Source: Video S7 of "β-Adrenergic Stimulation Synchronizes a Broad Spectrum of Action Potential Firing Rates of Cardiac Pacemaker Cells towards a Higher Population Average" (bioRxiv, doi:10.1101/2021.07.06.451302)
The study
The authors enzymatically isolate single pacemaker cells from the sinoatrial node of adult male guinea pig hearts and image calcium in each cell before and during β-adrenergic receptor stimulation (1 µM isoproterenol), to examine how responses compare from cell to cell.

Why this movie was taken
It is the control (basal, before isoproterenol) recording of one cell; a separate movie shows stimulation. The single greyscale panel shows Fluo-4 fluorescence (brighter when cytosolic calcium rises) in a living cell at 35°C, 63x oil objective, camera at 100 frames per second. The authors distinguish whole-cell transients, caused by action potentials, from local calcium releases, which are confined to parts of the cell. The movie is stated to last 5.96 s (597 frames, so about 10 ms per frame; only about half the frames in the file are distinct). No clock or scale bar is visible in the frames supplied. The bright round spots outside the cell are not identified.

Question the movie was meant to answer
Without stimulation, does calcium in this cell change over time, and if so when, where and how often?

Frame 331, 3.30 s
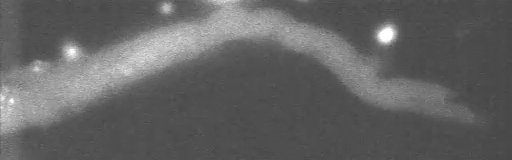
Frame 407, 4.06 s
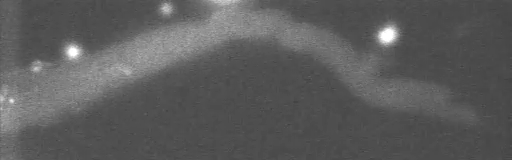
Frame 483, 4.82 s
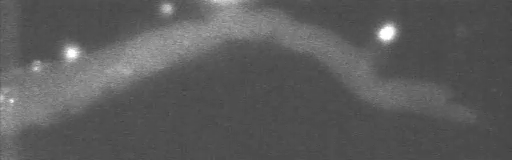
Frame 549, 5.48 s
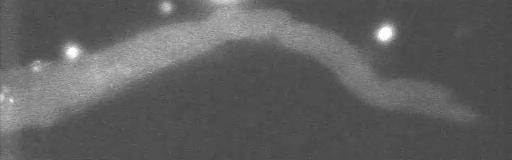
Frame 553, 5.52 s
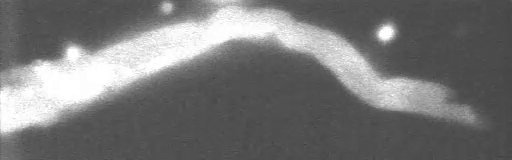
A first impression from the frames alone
A faint cell-wide calcium rise forms and fails in the middle of both complete diastoles. In each of the two complete intervals the cell makes a small diffuse calcium rise (about 2.2-2.5 s and 4.2-4.65 s), carrying discrete local releases, which then subsides to a lower level before the real pre-beat climb starts. These begin about 1.1-1.4 s after the preceding upstroke. The cell may have a faster calcium or membrane oscillation that misses threshold on its first attempt and succeeds on the next, so that slow firing would be skipped beats rather than one slow ramp. The rises are seen; a failed oscillator cycle is inference from only two intervals.

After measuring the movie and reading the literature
A slow pacemaker cell's between-beat calcium rises fail
In both complete pauses between beats of one isolated, unstimulated guinea pig pacemaker cell, calcium rose slightly along most of the cell about 1.5 s after the beat and fell back before a later rise ended in a beat; without a voltage record it cannot be shown that these were failed beats, though similar 'failed attempts' are described in drug-treated pacemaker cells.

Pacemaker cells approach each beat by a gradual depolarisation helped by local calcium releases. The cell in this movie beats only every 2.24-2.42 s without stimulation. The first reader saw a small calcium rise in the middle of each long pause and suggested it was a beat that failed.

No voltage was recorded, so the suggestion cannot be tested here. The rise itself is real, in 2 of 2 complete pauses of one cell. The whole-cell signal has a hump at frame 230 and a double one at frames 435 and 457, the main peaks 8.2% and 5.3% above baseline against 0.4% noise. Seven segments along the cell rise together, with mean correlations above 0.8 and lags of at most one frame, far more than time-shifted segments would give. The empty field stays flat and the cell does not move; bodies outside the cell drift and are poor controls. The rise is mainly diffuse, the second hump begins regionally, and only after it does calcium fall below its earlier level.

The best reading, at about 60%, is a failed ignition: the humps climb as steeply as the ramps that do end in beats, and the first reaches a level that on the successful ramp precedes the upstroke by 0.18 s. Against it, the spatial maps of humps and ramps match only when they share a subtracted baseline (0.79, 0.56); unshared pairs give 0.31 and 0.13. A store rhythm without depolarisation would look alike. The idea of a regular faster oscillator that skips beats is not supported: beat-to-hump intervals are 1.46 and 1.48 s, hump-to-beat 0.79 and 0.94 s. Isoproterenol gives 0 failed rises in 8 cycles of the same cell, but those cycles leave little time for one.

None of five other movies repeats the cell-wide hump; four have cycles too short to test it, and the slow cell in Video S6 has only regional bumps.

The authors' Figure 2A plots the same bumps, including the double one, but the passages read do not comment on them. The nearest known result, from the same laboratory, is 'missed ignitions' after failed growth of the release ensemble in stimulated dormant guinea pig cells; a 'failed AP attempt' is also shown under adenosine. What remains is an undrugged example in two pauses of one cell: a modest new case of a known kind, pending voltage and longer recordings.

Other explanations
1. Store-driven summation of local releases without a membrane event, by chance or by a shared store rhythm: about 25%. For: some local releases, regional first peak of hump 2, unmatched maps. Against: synchrony far above shifted segments disfavours chance, but does not exclude a shared store rhythm.
2. Delayed-afterdepolarisation-like release set by refilling after the beat: about 12%. For: main peaks at 1.46 and 1.48 s, though two coincidences are weak. Against: no propagating wave seen in the kymograph. It merges with the best explanation if the cell depolarises.
3. Illumination, focus or movement artefact: about 3%. Against: flat empty field, shift no more than 0.1 px. The authors' trace shows the same bumps, but it comes from the same recording and is not an independent control. Some outside bodies change by 5-12%, without consistent sign.
4. Regular fast oscillator with skipped beats (first reader): about 5%, a special case inside the best explanation. Against: unequal intervals, double hump. Not excluded if the period varies after a beat.

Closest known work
Nearest: PMC8063038 (opened): dormant guinea pig sinoatrial cells, simultaneous voltage and calcium; during early cAMP stimulation, two 'missed ignitions' were preceded by failed escalation of the local-release ensemble, and small slow voltage oscillations accompanied whole-cell calcium fluctuations. Same: species, group, failed rise between beats. Differs: dormant at baseline and stimulated, with voltage; here basal, beating slowly, no voltage.
PMC9730041 (opened in passages): isolated sinoatrial cells under adenosine; one example (Figure 7D) of release-ensemble growth insufficient to fire, called a 'missed attempt' or 'failed AP attempt'. Same: failed calcium growth in a beating cell. Differs: adenosine-induced.
PMC3695077 (opened in passages): early local releases may end before the calcium nadir, late ones build the pre-beat rise. Differs: no failed cell-wide rise in passages read.
PMC5612473 (opened in passages): local releases in guinea pig cells; no failed attempts in passages read.
PMC8997967, PMC4337365, PMC4062511 and PMC13174630 (no keyword match): nothing matching found.
Left as new: only that such a rise occurs without drug in a very slowly beating cell, in 2 of 2 complete pauses.

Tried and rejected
Lamp, focus or movement artefact: rejected on flat empty field and no more than 0.1 px shift. Bleaching as the cause of the fall after hump 2 (cell -7%): not supported by the empty field or by three bodies (+1.1%, +1.3%, -0.3%), but the drifting right spot fell 23%. Chance summation of independent releases: disfavoured by the shift test. Regular skipped-beat oscillator: intervals unequal. Map similarity as evidence for a failed ramp: withdrawn, because the high correlations share a baseline. Isoproterenol as support: withdrawn, cycles too short. The hump detector finds both humps in the main movie, and one small regional bump (Video S6) in five others. The end of a check (debris and isoproterenol nadir checks) crashed and is not used.

